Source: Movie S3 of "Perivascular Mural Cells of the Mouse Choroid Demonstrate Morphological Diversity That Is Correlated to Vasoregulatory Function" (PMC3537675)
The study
The authors image smooth muscle cells and pericytes around blood vessels of the choroid, the vascular bed supplying the outer retina, in tissue from adult albino mice carrying an α-SMA-GFP transgene. They describe the cells at different vessel levels and test how they respond to drugs.

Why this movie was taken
It is one of the live drug tests on freshly isolated, flat-mounted sclera-choroid explants, kept at 32°C in flowing oxygenated Ringer's solution. It shows a type 3 vessel (the authors' term for a precapillary arteriole) before, during and after A23187 (10 µM), a calcium ionophore. Green is GFP driven by the α-smooth muscle actin promoter; it fills the mural cells and is not a calcium sensor. The vessel wall lining and lumen are not separately labelled. Single panel; confocal maximum projections through the choroid, 11 frames. Labels run from "Baseline 0 min" to "Washout 60 min". The caption gives 30 min of drug, then washout; the last label appears to count from the start of washout. Frame interval may be uneven; no scale is given.

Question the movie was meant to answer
Do the mural cells or the vessel change when the ionophore is applied and then washed out, and if so, how and when?

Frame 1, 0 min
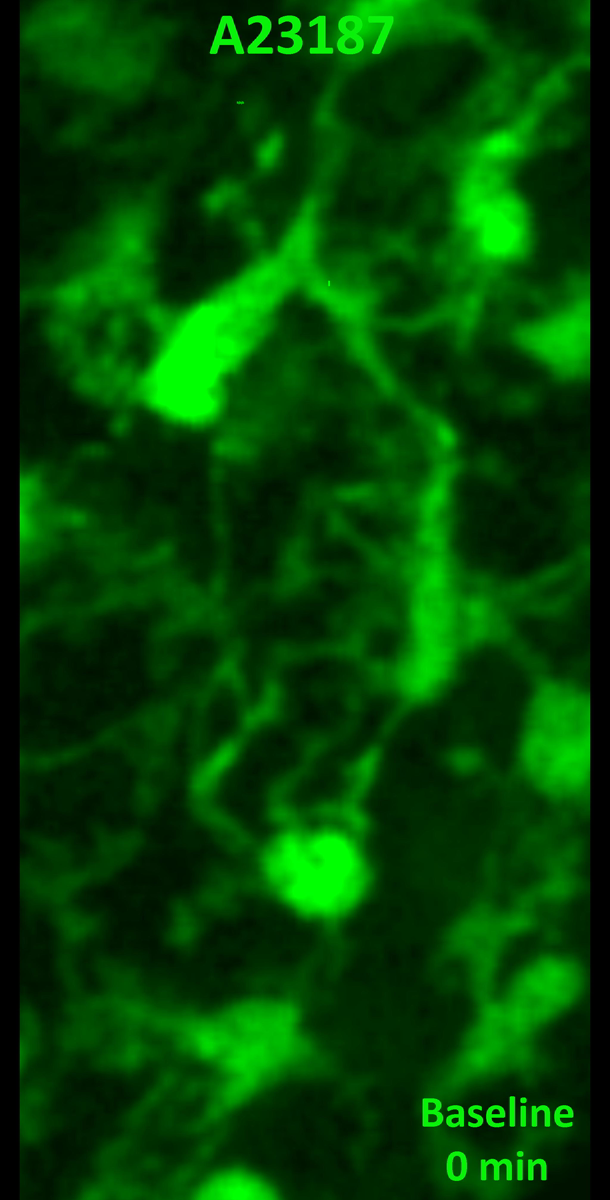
Mural cells, the contractile cells wrapped around the vessel, are at rest here on a precapillary arteriole, where arteriolar muscle gives way to capillary pericytes. The α-SMA promoter fills them with GFP, so the signal outlines cell bodies and processes but reports neither calcium nor force. Several bright somata, one nearly round and others elongated, give off slender branching processes. One soma tapers into a fork whose other arm continues into a long, thicker segment, and finer strands reach toward the round soma. Stellate, dimmer cells lie around them. This loose network, unlike the closely packed bands of muscle typical of larger arterioles, leaves much of the wall without visible GFP. The lumen is unlabelled, so its edges can only be inferred.

In mural cells generally, rising calcium activates calmodulin and myosin light-chain kinase, and actomyosin shortening narrows the vessel. A23187 carries calcium across membranes without needing receptors, so it tests whether these cells can contract at all. It could also raise endothelial calcium and release relaxing nitric oxide, opposing constriction. The explant probably lacks normal blood pressure, so cell shortening may be easier to see than a calibre change. One frame cannot establish resting tone; these extended processes are the reference.

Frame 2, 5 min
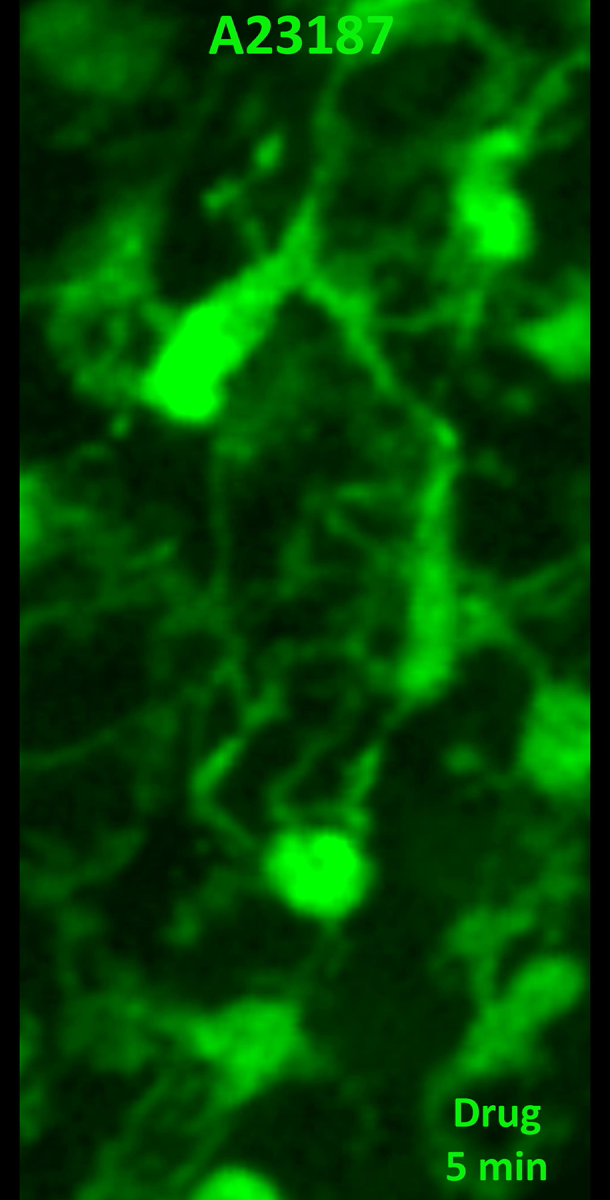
The mural cells have not visibly contracted after five minutes in A23187. The forked soma keeps its taper and both arms, the long segment keeps its length and width, and the round soma still holds its fine strands, with no pulling together of neighbouring cells. Slight differences in the dim stellate cells are small enough to come from focus.

Silence here does not mean calcium is unchanged, because GFP cannot report it. The ionophore must first diffuse into the explant and enter membranes, and the cells' pumps can initially export or store the incoming calcium, so cytosolic levels may still be too low to drive myosin. Force could also be building against the attached wall without shortening, or endothelial nitric oxide could be opposing it. These are guesses; later drug frames can separate a slow response from none. Any fast, large contraction lasting to this time point is ruled out for these cells.

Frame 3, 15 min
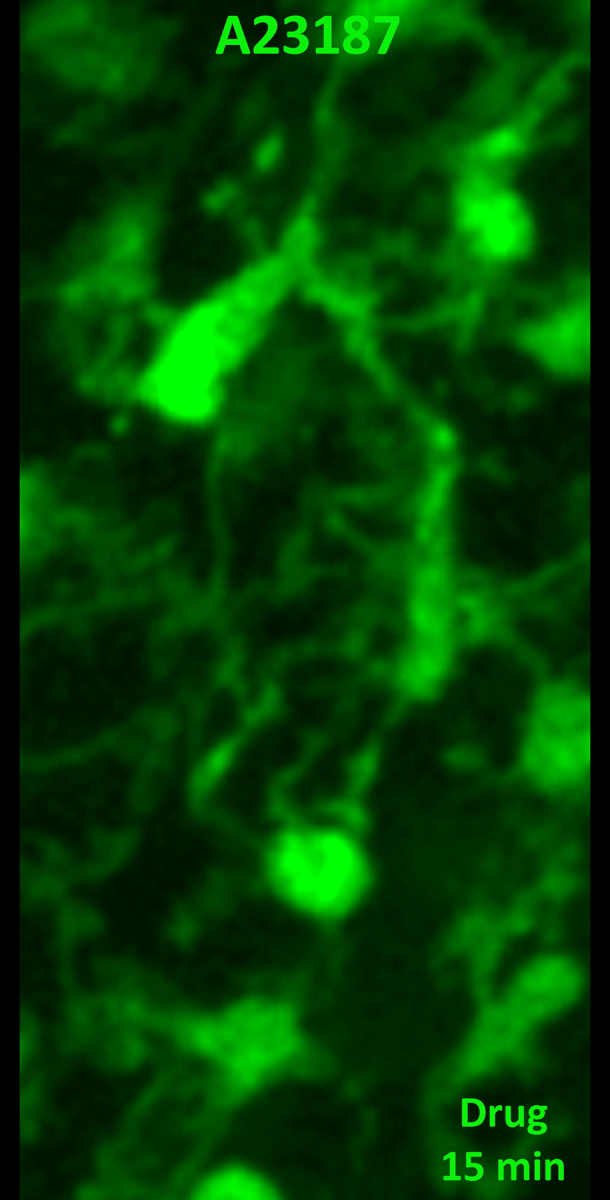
The mural cells still show no clear contraction after fifteen minutes in A23187, which weakens the idea that the drug simply needed a few more minutes to enter. Their somata remain in place: the forked cell keeps its taper and both arms, the long segment keeps its end points, and the round cell has not flattened or moved. The kinked strand reaching the round soma from the forked-cell side has become much fainter near the soma, but its course is unchanged, so it has not been drawn in. A fine strand below the forked soma looks slightly more bowed. Every cell in view is a little dimmer, most of all on that side of the field, so bleaching or a small focus change is as likely as early movement.

The cells may not yet have enough calcium to sustain myosin activation, or may contain too little organised contractile machinery to shorten against their attachments; both are guesses. The intact GFP-filled outlines argue against widespread membrane rupture, a possible toxic effect of ionophore. The remaining drug time can still reveal a slow response.

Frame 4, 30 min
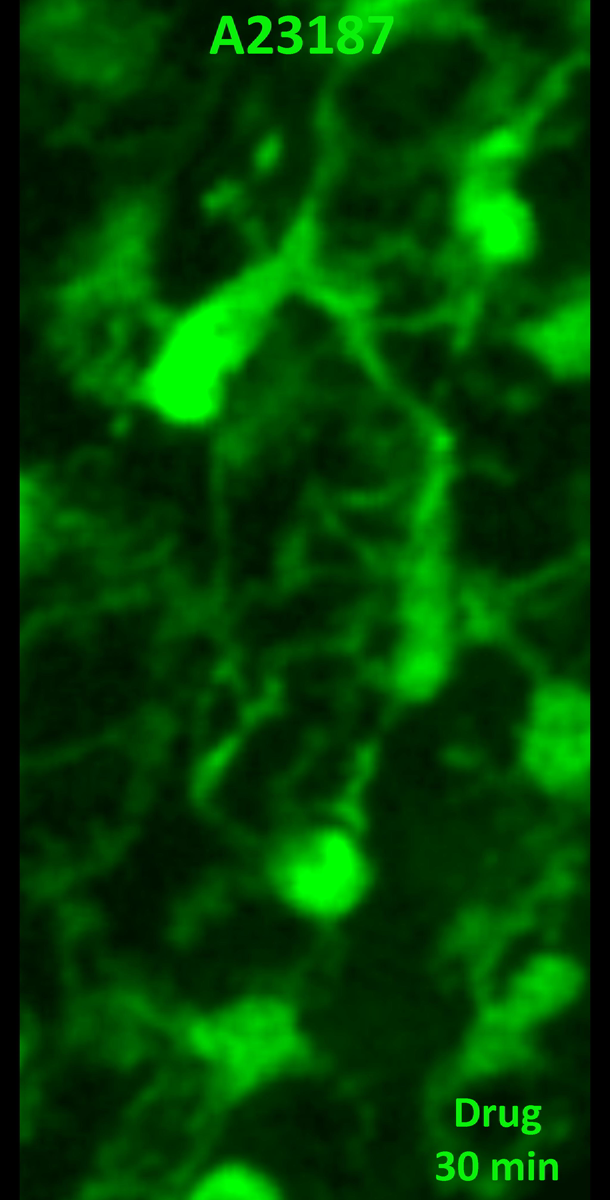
One mural cell is changing by the end of the drug period, but the cells have not contracted as a group. The round soma has lost GFP on the side facing the forked cell, where its signal is about a quarter lower than at fifteen minutes, and its brightly filled area has shrunk, although the other cells are as bright as they were at baseline. The fine strands entering it on that side are faint as well, while the sturdier strand on its other side remains. The long segment has shifted very slightly sideways along its whole length, including its upper end, and its lower tip is brighter, but it is neither shorter nor clearly broader. Spacing along the vessel has changed by less than half a percent.

The one-sided loss could be cytoplasm withdrawing or leaving that part of the cell, an early blebbing or vacuole, perhaps under calcium load; this is a guess. The cell could instead have rolled or sunk partly out of the imaged depth, since its strands dim with it. A slow calcium rise engaging myosin in the segment could move it sideways, but so could a slight tilt. Nothing here shows the lumen narrowing. Further change or recovery in washout would favour a real response.

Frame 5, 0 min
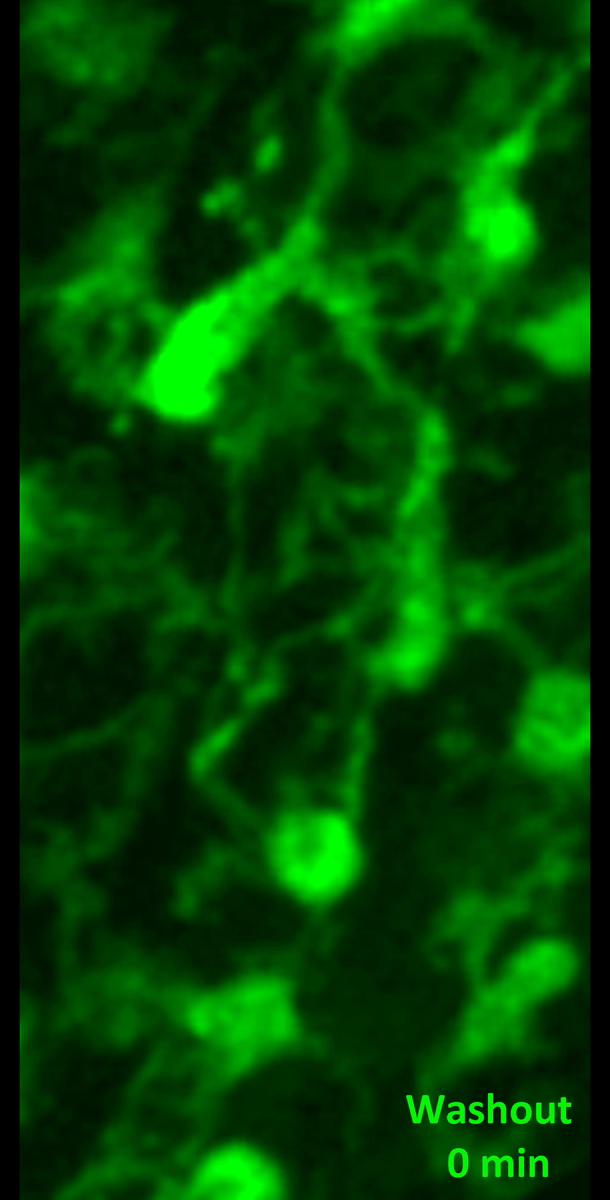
The mural cell network has drawn closer together along the vessel as washout begins. The round soma, its stellate neighbours and the cells beyond them have all moved toward the forked cell, which barely moves, while the upper soma on its other side edges inward. The field is nearly 3% shorter along the vessel and under 1% narrower across it. Most of the shortening lies between the forked cell and the round soma, and cells beyond that move together. The long segment has shifted sideways and looks more irregular but only marginally shorter, so cells are being carried closer rather than each visibly contracting.

The labels suggest little time between the last drug frame and this one, and this is by far the largest change yet, so it arrived around the change of solution rather than building through the drug period. At zero minutes of washout the cells probably still hold their calcium load, so actomyosin tension pulling on the surrounding tissue is plausible. Disturbance, relaxation or tilting of the explant as the bath was switched could produce the same convergence.

The kinked strand to the round soma is clearer again, so its earlier fading was probably partly a focus change rather than retraction. That soma's dim side is now a dim patch enclosed by a rim, perhaps a vacuole or fold, or simply a different depth. No lumen narrowing can be read here.

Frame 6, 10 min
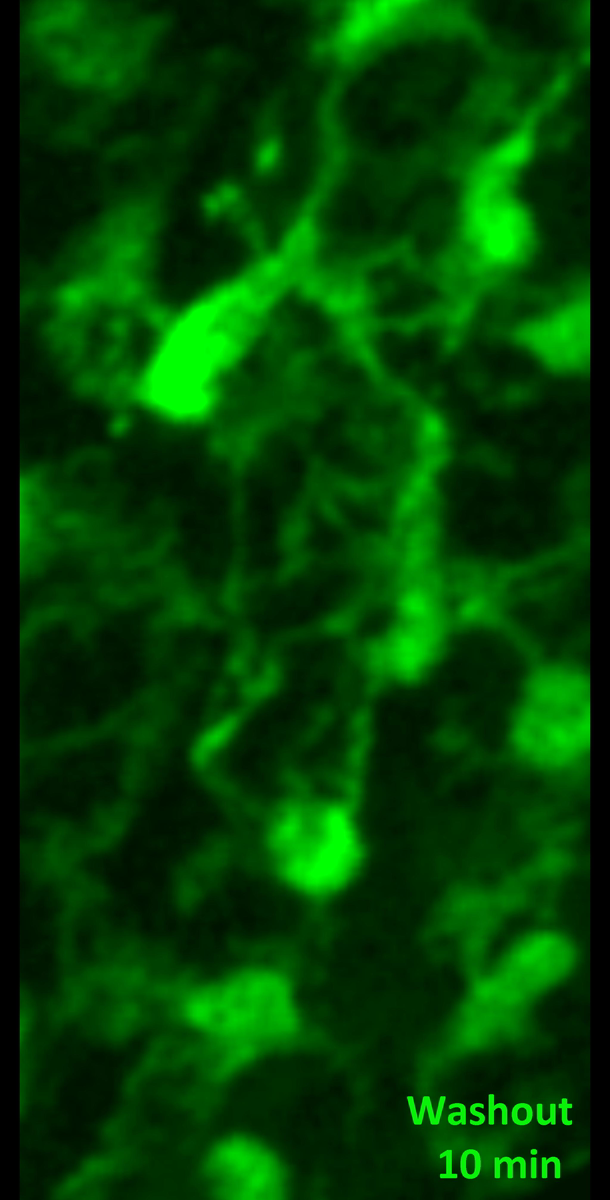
The mural cell network has kept drawing together through the first ten minutes of washout, with no sign of relaxing. This step is smaller than the last, about 1% along the vessel. The forked cell stays put and its upper neighbours edge slightly toward it, while the round soma and every cell beyond it move toward it by nearly the same amount. The far cells are therefore carried as a group, and the shortening lies mainly in the stretch spanned by the long segment. That is neither a uniform slide of the explant nor an even shrinkage of the whole field. It is slight, and uneven tilt or settling of the tissue could still contribute.

A23187 is lipid-soluble and may leave membranes slowly, so calcium may remain high enough to sustain myosin tension; that is a guess. Most cells keep their shapes, and no narrowing of the lumen can be read.

The round soma's dim patch persists and its kinked strand has faded again, fitting a small depth shift. Because GFP usually fills nuclei as well as cytoplasm, a vacuole or fold explains the patch better than a nucleus would.

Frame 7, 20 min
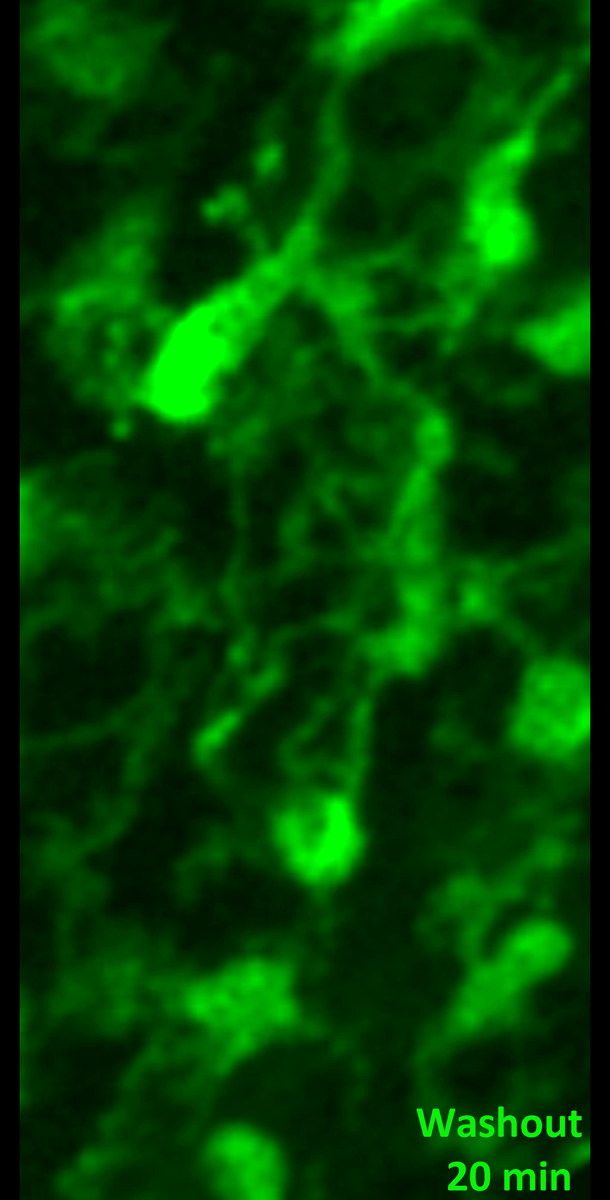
The mural cell network is still drawing together after twenty minutes of washout, without relaxing. This step, close to 2% along the vessel, is at least as large as the previous one, and the field is now nearly 6% shorter than at baseline but only about 1% narrower. The round soma, its stellate neighbour and the elongated cell beside them have moved toward the forked cell largely as a group, while the forked cell and upper soma hardly move. Most of the shortening again lies between the two groups, where the long segment looks slightly shorter, more crooked and lumpier.

Lingering ionophore and calcium could keep myosin active in that stretch, but the segment could equally be buckling passively as surrounding tissue recoils or tilts. A simple tilt of the whole field would have to approach twenty degrees and would compress it evenly, so it fits less well than a local cause. Persistence over three washout frames argues against flicker, not against slow settling.

The round soma's dim centre is sharper and its body slightly narrower. The fine loop above it is clearer while its kinked strand keeps fading, so depth changes still contribute. The cells remain GFP-filled, and the frame shows no readable lumen narrowing.

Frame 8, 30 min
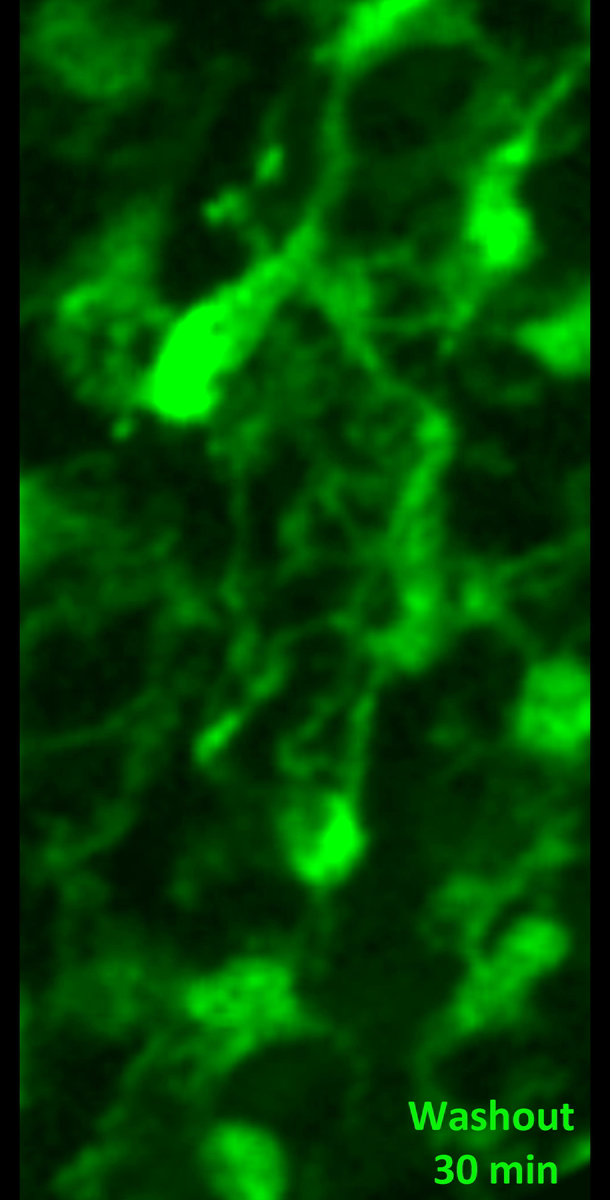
The mural cell network has almost stopped drawing together by thirty minutes of washout. The forked cell and the upper part of the long segment hold position, the segment keeps its crooked shape, though its lower end is dimmer and more spread out, and the round soma's neighbours have moved only marginally further inward, within frame-to-frame variation. The shortening is neither growing clearly nor reversing. Sustained myosin tension at a new balance with the attached tissue could hold it there, but so could an explant that has simply finished settling. Relaxation would favour the first.

The clearest change is confined to the round soma: its ring of GFP has become a lopsided crescent because the rim on the forked-cell side is much dimmer. The rim beneath the sturdier strand has not brightened to match, and the cell's total signal is about a third below baseline while other somata hold theirs. GFP is therefore leaving the cell or the imaged depth, rather than merely being moved to one side. Blebbing or leakage, perhaps under calcium stress, could do this, as could the cell rolling so that one rim is hidden. Its strands remain attached, so this is not evidence of detachment or contraction, and lumen calibre still cannot be read.

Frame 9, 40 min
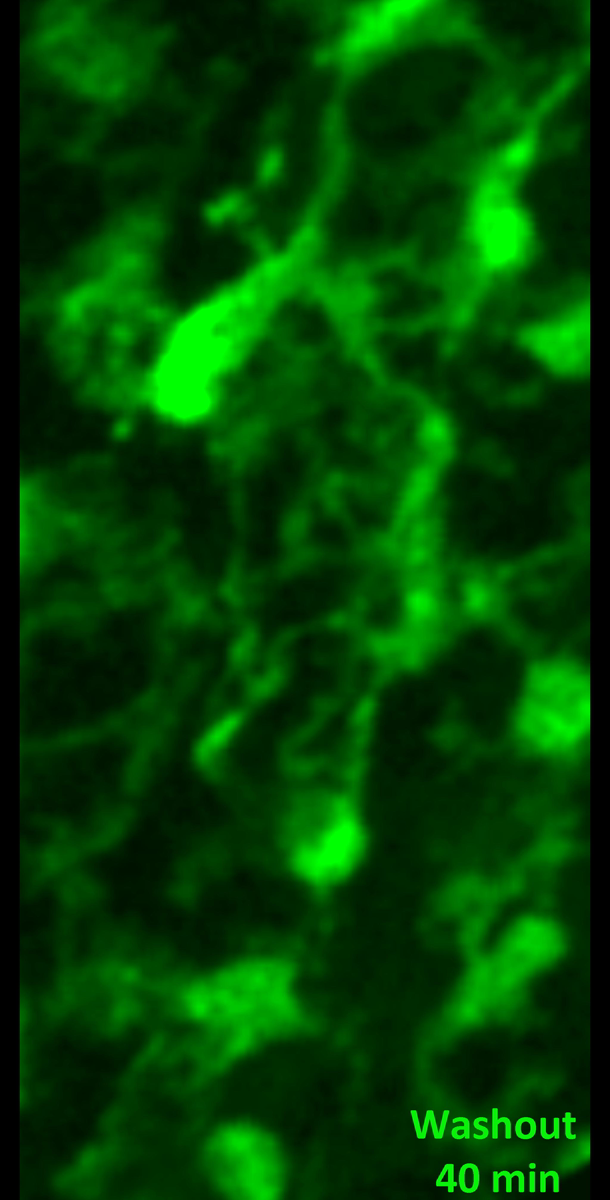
The mural cell network is holding its slightly shortened arrangement after forty minutes of washout, neither relaxing nor drawing in further. The forked cell keeps its taper, the long segment stays crooked with both ends in place, and the cells beyond the round soma shift only within frame-to-frame variation. Sustained myosin tension, from calcium or ionophore still held in the cells, could maintain this. The lack of recovery now fits equally well with tissue that has settled into a new position, so washout has not shown a reversible drug response.

The round soma remains lopsided: GFP is concentrated at its base, farthest from the forked cell, and the opposite rim is now very dim. Persistence over two frames makes flicker less likely, but a lasting tilt or depth change could still explain it, as could cytoplasm displaced around a vacuole. Its sturdier strand remains attached. The lumen shows no readable change.

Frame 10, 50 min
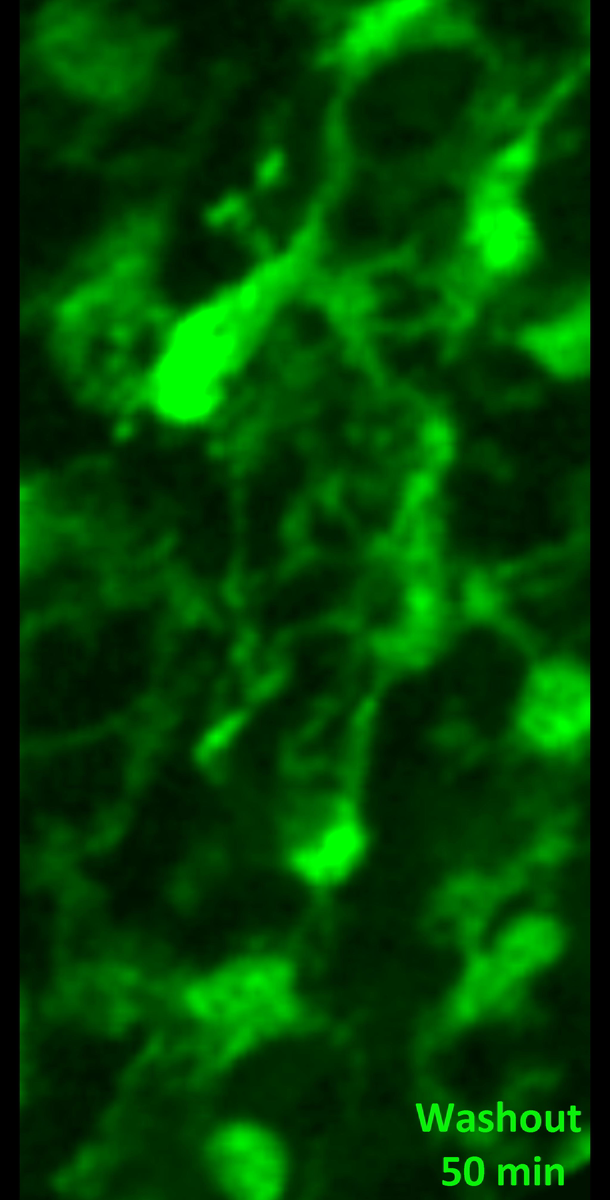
The mural cell network is still holding its shortened arrangement after fifty minutes of washout, with at most a very slow further creep. The forked cell, the crooked long segment and the elongated cell beyond the round soma keep their shapes, the upper cells edge slightly toward the forked cell, and no process lengthens to suggest relaxation. The latest step is under half a percent along the vessel. A persistent set of tension or the last of a slow settling would look the same, and no change in lumen calibre can be read.

Only the round soma changes clearly. Its rim facing the forked cell has faded further into a faint haze, leaving the GFP in a compact, bean-shaped mass at the base, still joined to the sturdier strand. That mass is no brighter than the slight rise shared by other cells in this frame, so the missing GFP has not been gathered into it. The change has advanced in one direction since the end of the drug period while neighbours stayed filled, which makes a whole-explant tilt less likely, though this cell alone could be rotating or shifting in depth. It may be blebbing, leaking or losing cytoplasm on one side, perhaps from lingering calcium stress. One cell cannot tie that to the drug, and the GFP it still holds argues against complete rupture.

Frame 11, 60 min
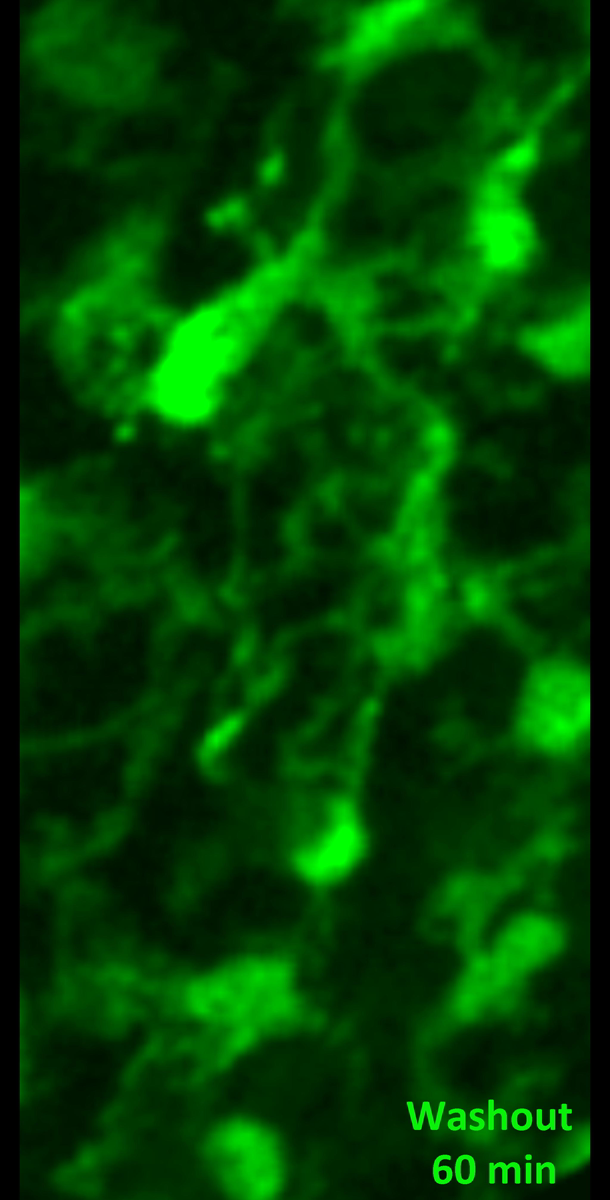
The mural cell network ends the hour of washout still shortened, without relaxing. Since about thirty minutes it has crept together by only about a further 1%, against nearly 6% in the steps before, with the upper cells edging toward the forked cell. The forked cell, the crooked long segment and the elongated cell beyond the round soma keep their shapes.

The round soma has nearly stopped changing. Its GFP forms a smooth crescent at the base, tapering into the sturdier strand, and the remaining haze on the forked-cell side is a little fainter still. This soma has lost about 40% of its baseline signal while other somata have kept theirs, so the loss is not bleaching of the whole field. Local loss of cytoplasm, or the cell rolling partly out of the imaged depth, still fits, but one cell cannot show that the ionophore caused it.

Across the movie, these cells gave no fast, strong contraction in A23187, only a modest convergence that appeared mainly around the switch to washout, continued to about twenty minutes and did not reverse. Lingering ionophore with sustained myosin tension could explain it, as could disturbance and slow settling of the explant; a vehicle-only control would help separate them. Retained GFP elsewhere argues against widespread membrane rupture. Because the lumen is unlabelled, unchanged calibre cannot be claimed.

